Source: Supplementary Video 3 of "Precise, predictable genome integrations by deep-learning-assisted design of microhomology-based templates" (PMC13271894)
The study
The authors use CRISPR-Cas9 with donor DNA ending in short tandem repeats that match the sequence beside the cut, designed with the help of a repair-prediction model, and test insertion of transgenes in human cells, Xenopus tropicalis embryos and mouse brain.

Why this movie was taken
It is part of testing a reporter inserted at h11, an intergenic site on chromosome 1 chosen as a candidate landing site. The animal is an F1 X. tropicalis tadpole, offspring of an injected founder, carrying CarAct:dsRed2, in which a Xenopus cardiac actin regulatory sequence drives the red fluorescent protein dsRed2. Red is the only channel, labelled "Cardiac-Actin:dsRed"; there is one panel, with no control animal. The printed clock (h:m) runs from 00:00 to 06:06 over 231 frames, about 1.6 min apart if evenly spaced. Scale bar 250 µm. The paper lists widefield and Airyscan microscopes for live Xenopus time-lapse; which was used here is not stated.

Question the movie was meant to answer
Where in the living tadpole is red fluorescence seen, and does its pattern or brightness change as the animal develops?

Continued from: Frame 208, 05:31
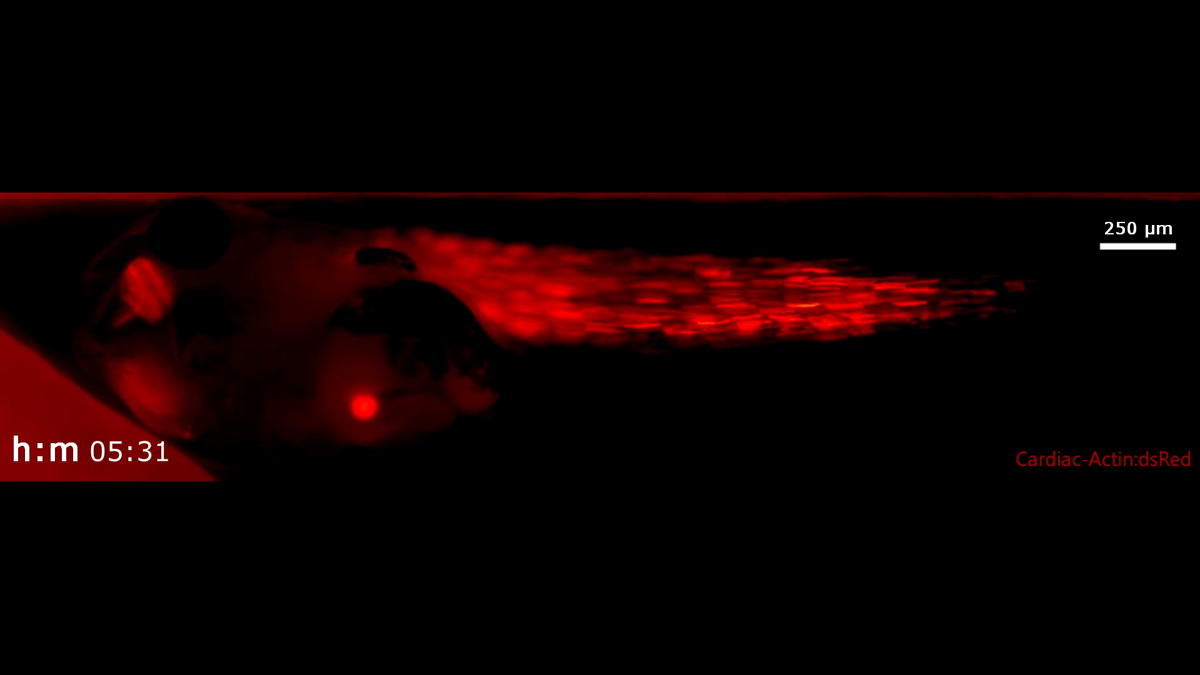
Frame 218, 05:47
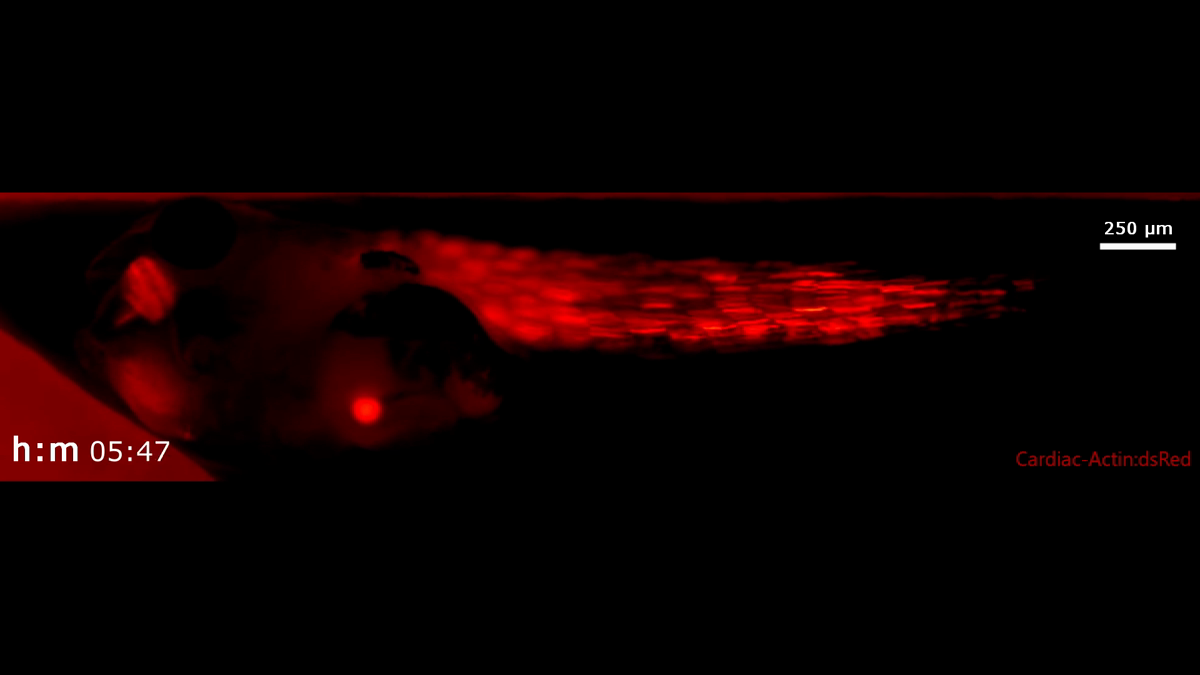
The axis extends slightly in the one new picture of this interval, at 05:32. The eye and head muscles move about 13 µm tailward and a followed rear fibre about 26 µm, and two tail fibres separate from 672 to 678 µm. The gradient continues the lengthening seen throughout, though a small bend could produce as much in a single step. The picture then repeats to 05:47, so those minutes do not show a pause.

The tail fibres keep their order and the rearmost ones gain only slightly. Many fibres are near the display limit, which would mask further accumulation of dsRed2.

The ventral disc travels with the gut and keeps its size and rim, so it is probably embedded in the viscera. That favours a gallbladder or gut structure without excluding other tissue. The jaw bundle and throat muscle keep their strands.

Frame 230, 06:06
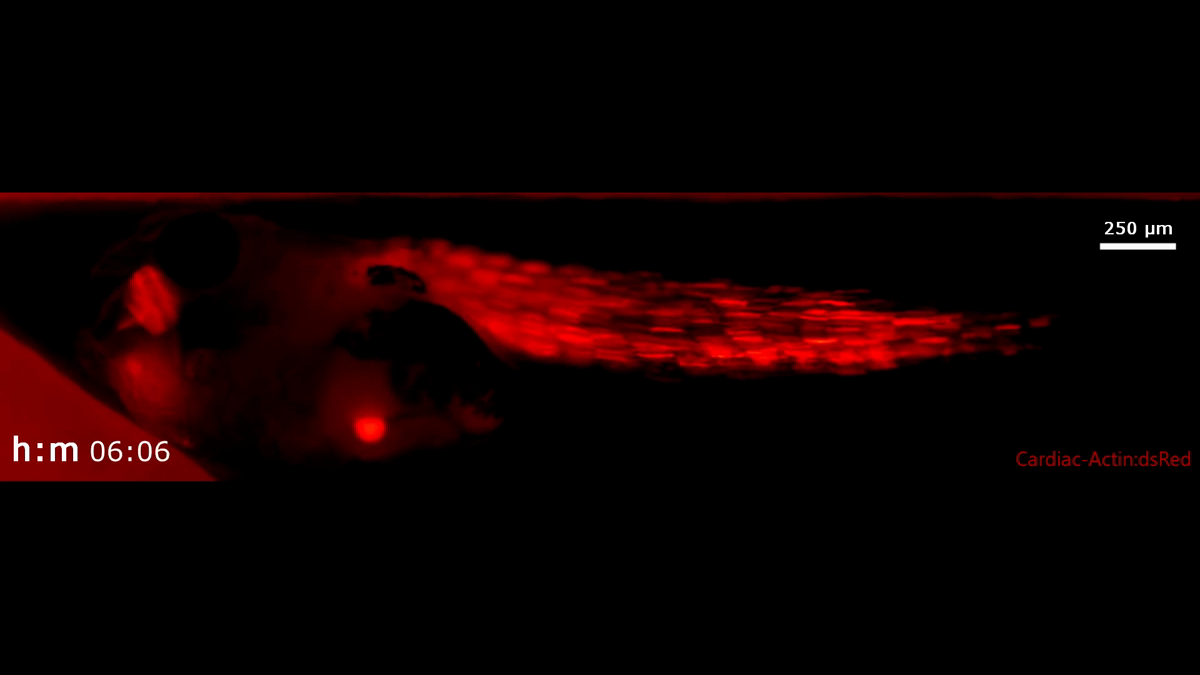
The tadpole partly reverses its large roll, and its axis is still lengthening. In the two new pictures, at 05:48 and 05:53, the eye and ventral disc drop about 50-60 µm and the rear tail about 105 µm, so posture dominates the motion. Even so, two followed tail fibres separate from 678 to 692 µm, and the rearmost clear fibre brightens by roughly a sixth. The picture repeats from 05:53 to 06:06.

The jaw bundle remains strongly striped and the throat glow turns rounder and brighter. Their return toward an earlier outline shows how far view affects shape, whereas their brightness now far exceeds that of the first head signal. The disc stays with the gut; no series of pictures is fast enough to test for a beat.

By the end, the h11 reporter is clear in segmented axial muscle and very probably present in jaw and throat muscle. Heart expression remains unresolved: the region between throat and gut is dark. The gradual gains over many pictures fit continuing muscle differentiation and dsRed2 accumulation, while exact rates remain uncertain because the animal rolls and the brightest fibres saturate.

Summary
Differentiating muscle switches on sarcomeric actin genes. The cardiac actin sequence at h11 should therefore drive dsRed2 in skeletal and cardiac muscle, with fluorescence lagging because the protein matures slowly.

The axial muscle lengthens and fills with reporter together. From 00:00 to 06:06 the eye-to-last-visible-fibre distance rises from about 2.1 to 2.8 mm. Part is stretch: the distance from the eye to one followed tail fibre grows from 2.02 to 2.45 mm, and two tail fibres move apart from 514 to 692 µm. The rest comes from fibres that become visible farther tailward, notably at about 00:12-00:33, 01:23 and 02:52-03:13. Followed tail fibres become about two to four times brighter at their peaks, and the tail area above a fixed brightness rises more than threefold.

Jaw muscle appears as a faint crescent beneath the eye by 01:53, a band at 02:52 and strands by 03:13; throat muscle follows below it. The gut folds, and head and belly haze dims, perhaps through yolk use, spreading pigment or rotation, so the muscle gain is not a general brightening. A compact ventral spot appears in the gut at 03:13 and becomes a disc by 04:57.

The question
The movie answers where and whether, but not exactly how fast. Fluorescence lies in segmented trunk and tail fibres in every picture and very probably in jaw and throat muscles, which carry dsRed2 in an older animal of the same line. Heart expression is unresolved. Another cardiac actin reporter line marks heart, somites and the interhyoid throat muscle (PMC4990356), but here the region between throat and gut stays without a bright chamber.

The pattern changes: axial signal strengthens and extends tailward, and head muscles light up in a gradual sequence. This fits continuing differentiation and reporter accumulation. Roll, focus and saturation of the brightest fibres limit any rate, and with no control animal the belly and ventral disc cannot be separated from autofluorescence. Nothing here tests h11 against other sites.

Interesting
The movie contains only 32 different pictures, usually about 11 minutes apart by the clock, each repeated. The stepwise motion and perfect stillness come from this sampling, so slips, pauses and beating cannot be inferred. If the clock is right, the spacing of the two followed tail fibres grew by about a third in six hours, with no picture showing it shorten; raw frame times would confirm the rate.

Tail growth outpaces the trunk. A trunk landmark and a mid-tail fibre separate by about 23%, against 35% between the tail fibres. Tilt could exaggerate this, but gradual extension over many pictures, with fibres visible along the tail throughout, favours growth. Three-dimensional imaging of myotome boundaries would test it.

The ventral disc, 80-90 µm across, travels with the gut well behind the throat. That mildly favours gallbladder over heart, without proof. Fast imaging, non-transgenic siblings and spectral imaging would decide.

Neighbouring fibres differ in brightness although an F1 should carry the insertion in all cells. Age, fibre type, depth, promoter activity or variegated silencing could explain it; a second muscle reporter and dsRed2 transcript staining would separate these.

